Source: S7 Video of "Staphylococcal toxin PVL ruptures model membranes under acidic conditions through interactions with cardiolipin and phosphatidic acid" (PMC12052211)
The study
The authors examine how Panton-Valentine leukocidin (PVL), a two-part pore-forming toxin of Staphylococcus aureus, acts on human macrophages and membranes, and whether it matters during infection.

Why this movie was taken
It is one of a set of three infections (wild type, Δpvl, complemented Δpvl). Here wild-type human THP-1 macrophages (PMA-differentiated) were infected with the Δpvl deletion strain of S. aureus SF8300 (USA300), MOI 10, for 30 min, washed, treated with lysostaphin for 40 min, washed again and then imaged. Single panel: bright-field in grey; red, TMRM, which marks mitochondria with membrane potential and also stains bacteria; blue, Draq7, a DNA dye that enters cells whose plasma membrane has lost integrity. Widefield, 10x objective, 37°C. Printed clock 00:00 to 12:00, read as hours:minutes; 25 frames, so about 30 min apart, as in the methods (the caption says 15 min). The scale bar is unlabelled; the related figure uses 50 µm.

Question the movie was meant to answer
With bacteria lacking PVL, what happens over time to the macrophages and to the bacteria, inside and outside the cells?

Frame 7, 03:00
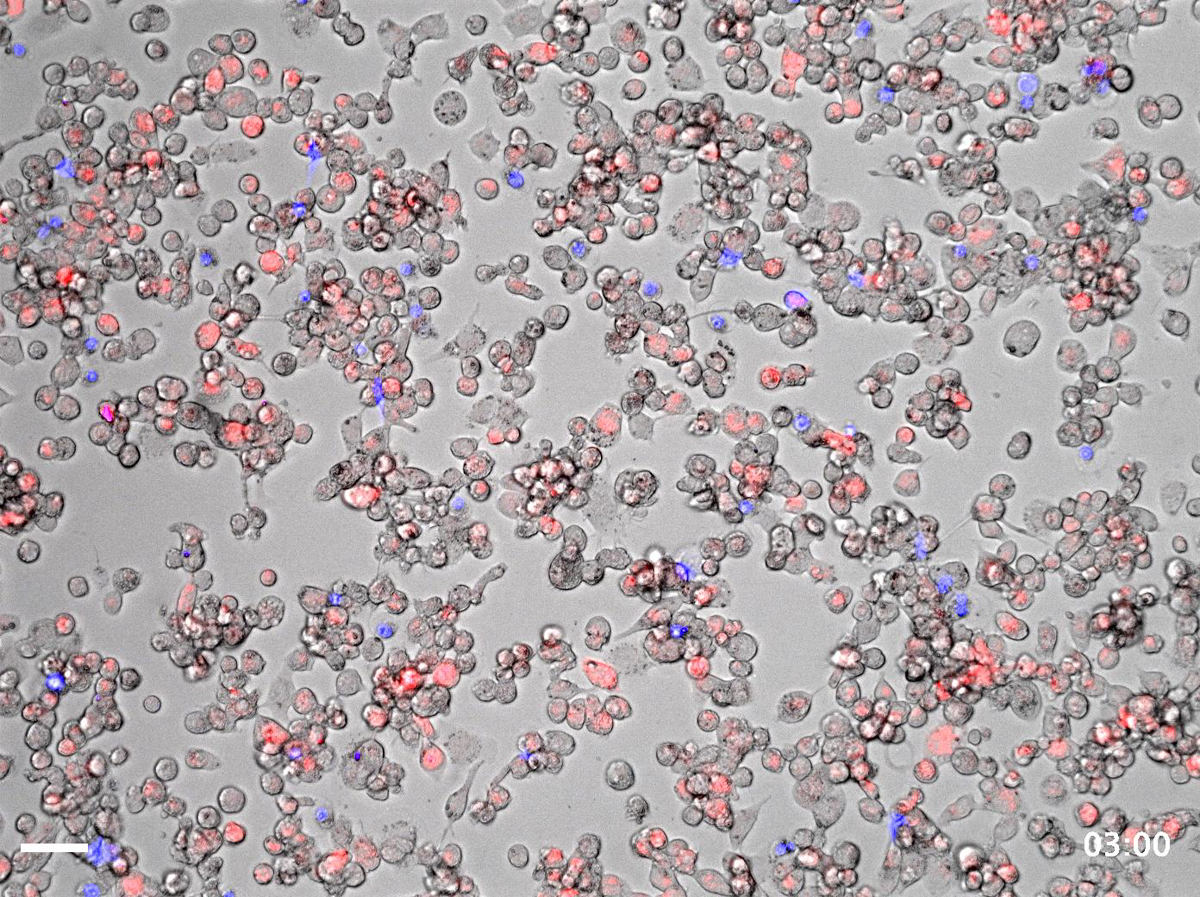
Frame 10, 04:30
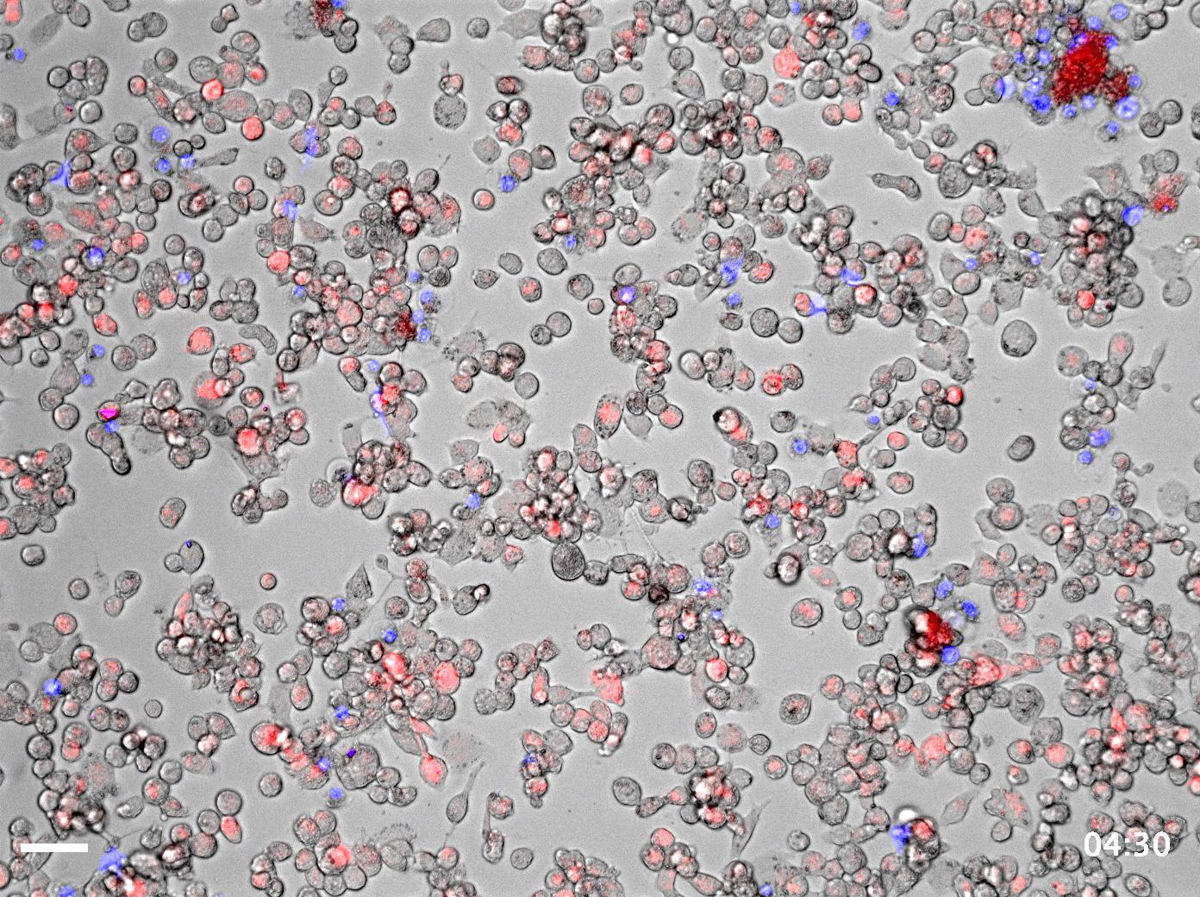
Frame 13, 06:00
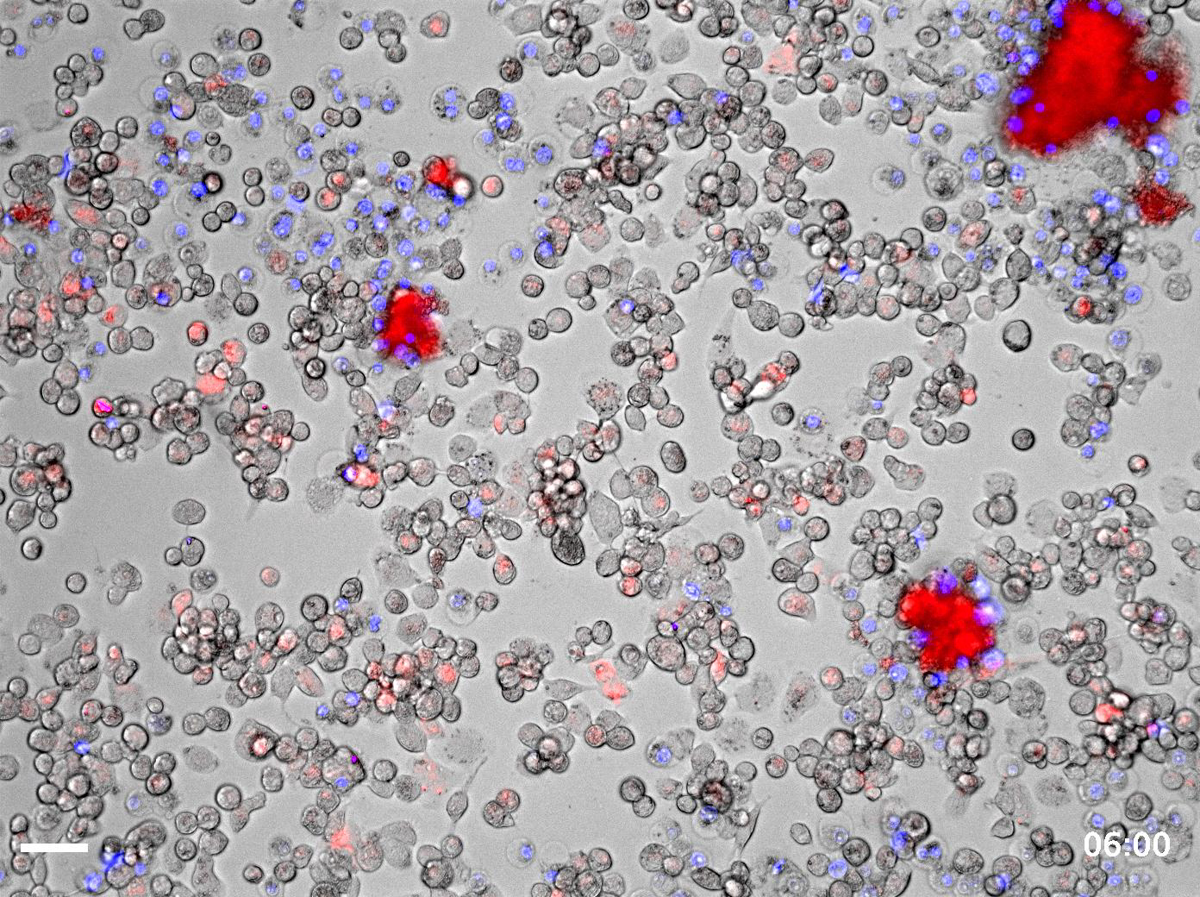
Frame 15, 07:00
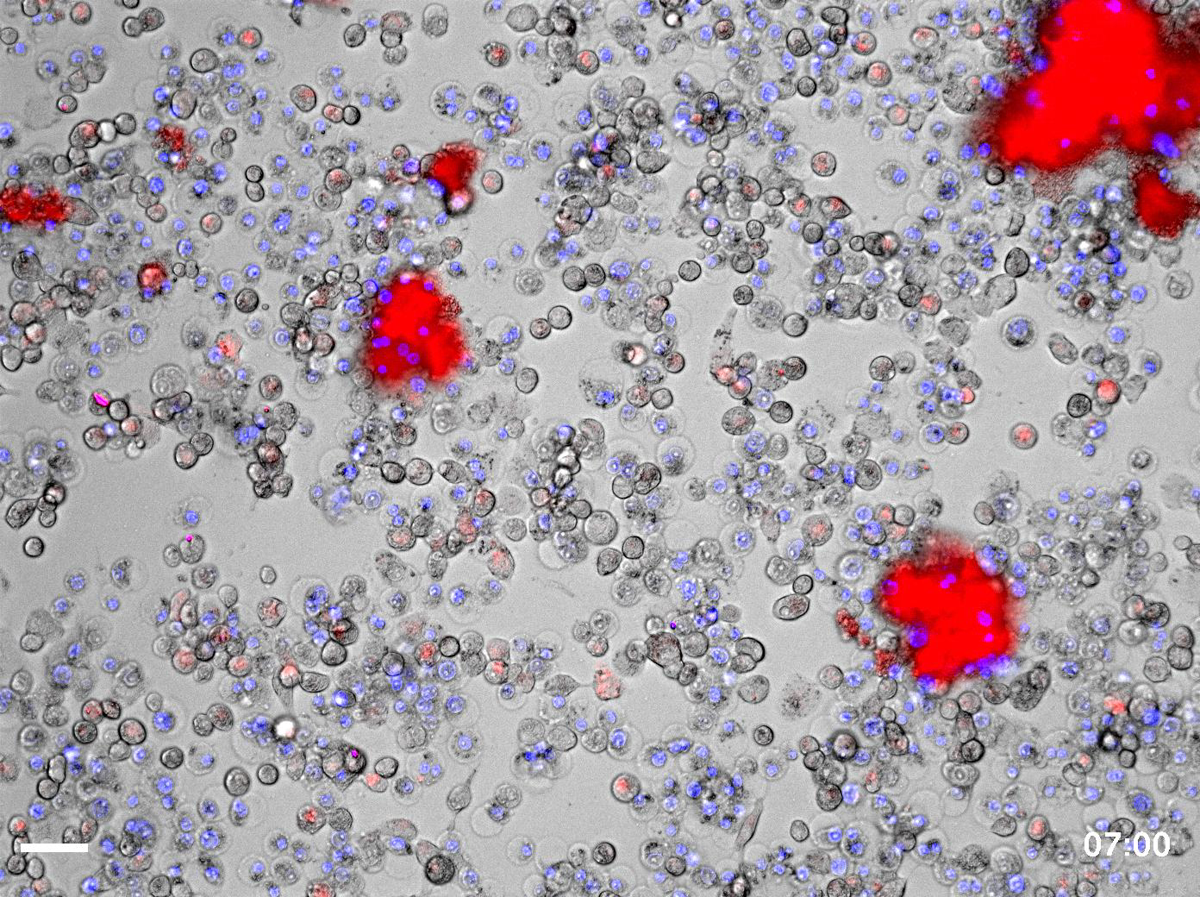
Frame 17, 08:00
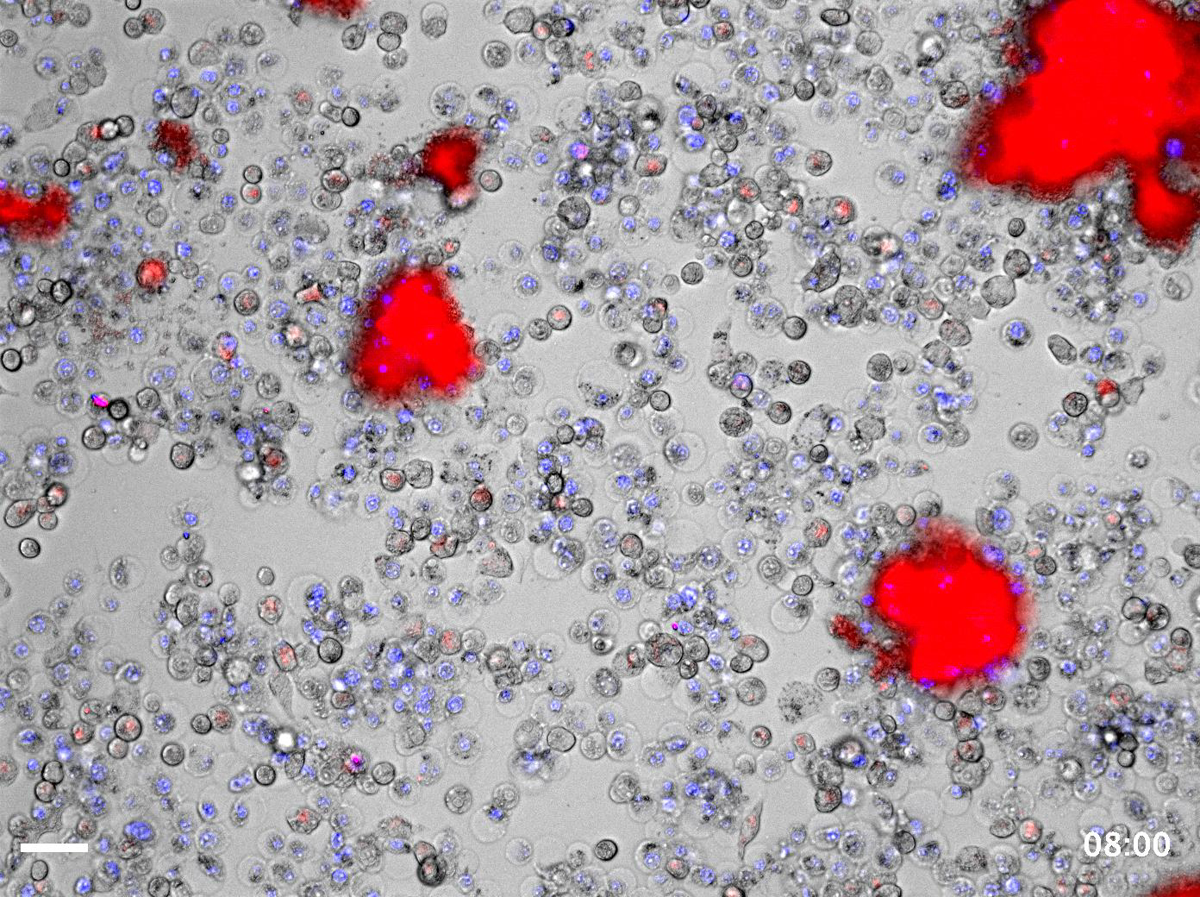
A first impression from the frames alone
Lethality does not follow visible bacterial mass: a tiny focus sits in the first large death zone. Seen: between 05:00 and 06:00 dozens of Draq7-positive nuclei appear around small foci in the upper left. The larger, brighter second colony has only a narrow rim of dead cells, and many cells a few widths away from it exclude Draq7. Known: S. aureus toxin output is under quorum-sensing (agr) control and can differ between clonal groups. Inference: founders may differ in toxin state, or the macrophages there may carry many unseen intracellular bacteria that reach lysis together. A source outside the field at the left edge, where a focus appears by 06:00, is another option.

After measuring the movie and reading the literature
Small bacterial spot, large patch of dead macrophages
In one dish of human macrophages infected with Staphylococcus aureus, 1 of 11 bacterial spots was already ringed by dead cells when first detected, although most of the field was alive, while a colony about fourteen times larger at that time had mostly living neighbours; why is unknown.

No cause can be tested here: there is no toxin reporter, no bacterial count per cell, one Δpvl field, and 30 min steps. What follows is a description with ranked explanations.

Macrophages infected with PVL-negative S. aureus stay mostly alive for about five hours while a few cells burst and seed colonies. The first reader saw that cells round a small upper-left focus died while those round a larger lower-right colony lived.

The contrast is there. At 05:30 the small focus covers 248 px and has 16 dead nuclei per 16 reference nuclei within 70 px; the larger colony covers 3,361 px and has 13 of 35. The reference is the later peak Draq7 count, and one TMRM-bright cell beside the small focus is still Draq7-negative at 06:00. Further out, at 75-125 px, newly dead cells are 13/23 against 2/29. It is not the first death zone: the upper-right colony killed its neighbours as early or earlier.

How unusual is it? At first detection, 1 of 11 Δpvl foci was ringed by dead cells in a mostly living field; 1 of 24 in wild type and 0 of 28 in the complemented strain. One more Δpvl focus comes close (12/15). A general rule that lethality ignores colony size is not shown: rank correlations are non-significant but reach +0.70 with few foci.

Mitochondrial signal in the patch fell from 10.0% to 4.6% of area between 04:30 and 05:00 and held at about 10% round the large colony. The loss is graded outward from the small focus (0.29, 0.29, 0.61, 0.74 of baseline) and mostly comes a frame before Draq7.

My first reading was that the insult entered from the top edge, where a bacterial mass sits at 03:30-04:30. The check went partly against it: the strongest top-strip value included that mass, and an intermediate row was unaffected while a deeper one had fallen. A left-edge source is unlikely. Several sources together, including a later focus inside the patch and some off-field, remain most likely (about 45%); founder toxin state and joint lysis of heavily infected cells are each about 20%.

Δpvl bacteria still make alpha-haemolysin, and S. aureus culture filtrates alone kill THP-1 cells, so killing without contact needs no new mechanism. The paper reports strain averages only. The nearest opened work shows clonal escape from a few macrophages; what remains new is a per-focus contrast seen in one focus. Wider tiles, labelled bacteria and shorter intervals would decide it.

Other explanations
1. Founder-specific toxin state, agr or other (about 20%). For: size-matched foci differ at first detection (D 16/16 and A 12/15; B 6/21, C 9/25) and death is graded round D. Against: different clock times (D frame 12, B frame 9), so part of the difference is time; 1 of 11 foci; no reporter; surviving neighbour beside D.
2. Local cells carried many unseen bacteria and lysed together (about 20%). For: a focus appears inside the patch later; in WT a dead patch is seen before its foci; y120-180 loses TMRM before D passes the detector. Against: loss over most of the patch in one 30 min step; intracellular load not measurable with TMRM.
3. Top-edge source alone (about 7%): see the row data above.
4. Left-edge source, the first reader's option (about 2%): left column still 0.99 of baseline at frame 11; left focus has 5/21 dead at frame 13.
5. Cell packing or dye access (about 3%): local density does not predict death (AUC 0.42-0.49), though the dense clump beside C survives longer.
6. Artefact or chance choice of one extreme focus (about 3% for the patch itself; chance selection remains possible for calling D special).

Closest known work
Nearest: PMC9867732 (opened). Same: a few macrophages fail, form clonal S. aureus masses, lyse and found colonies. Left as new: only the per-focus contrast of bystander death and visible size, in 1 of 11 foci here.
PMC12052211 (opened): same movie, no spatial analysis.
PMC5595439 (opened): bimodal agr within aggregates; no comparison between colonies among macrophages in the passages read.
PMC4466499 (opened): culture filtrates kill THP-1 cells through LukAB; bulk assay.
PMC13458059 (abstract only): single-cell agr dynamics in microfluidics.
PMC6050959 (abstract only): agr dispensable for growth in the phagolysosome.

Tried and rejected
Drift and repeated frames, left-edge source, cell density: rejected. My own first reading of a wave entering from the top edge: weakened by the masked test.
Results against or neutral: rank correlation of focus area with local dead fraction, main -0.26 to +0.70 (smallest p 0.09, 4-9 foci), WT -0.48 to +0.37 (smallest p 0.07), complemented -0.20 to +0.18. Main is positive at frames 10 and 13 (0.70, 0.68), so the test is too weak to show independence from size; annuli overlap and fractions saturate.
Distance to a focus predicts death only modestly: main AUC 0.67, 0.75, 0.63, 0.54 at frames 11-14; mass/distance 0.67, 0.67, 0.62, 0.55; WT 0.67-0.68 and 0.62-0.64; complemented 0.46-0.60 and 0.49-0.56. Dead fraction by frame-edge distance is similar at frame 11 (43/219 at the edge, 39/227 in the centre) and higher at the edge by frame 13 (103/219 vs 56/227). S10: red floods the field, not testable.

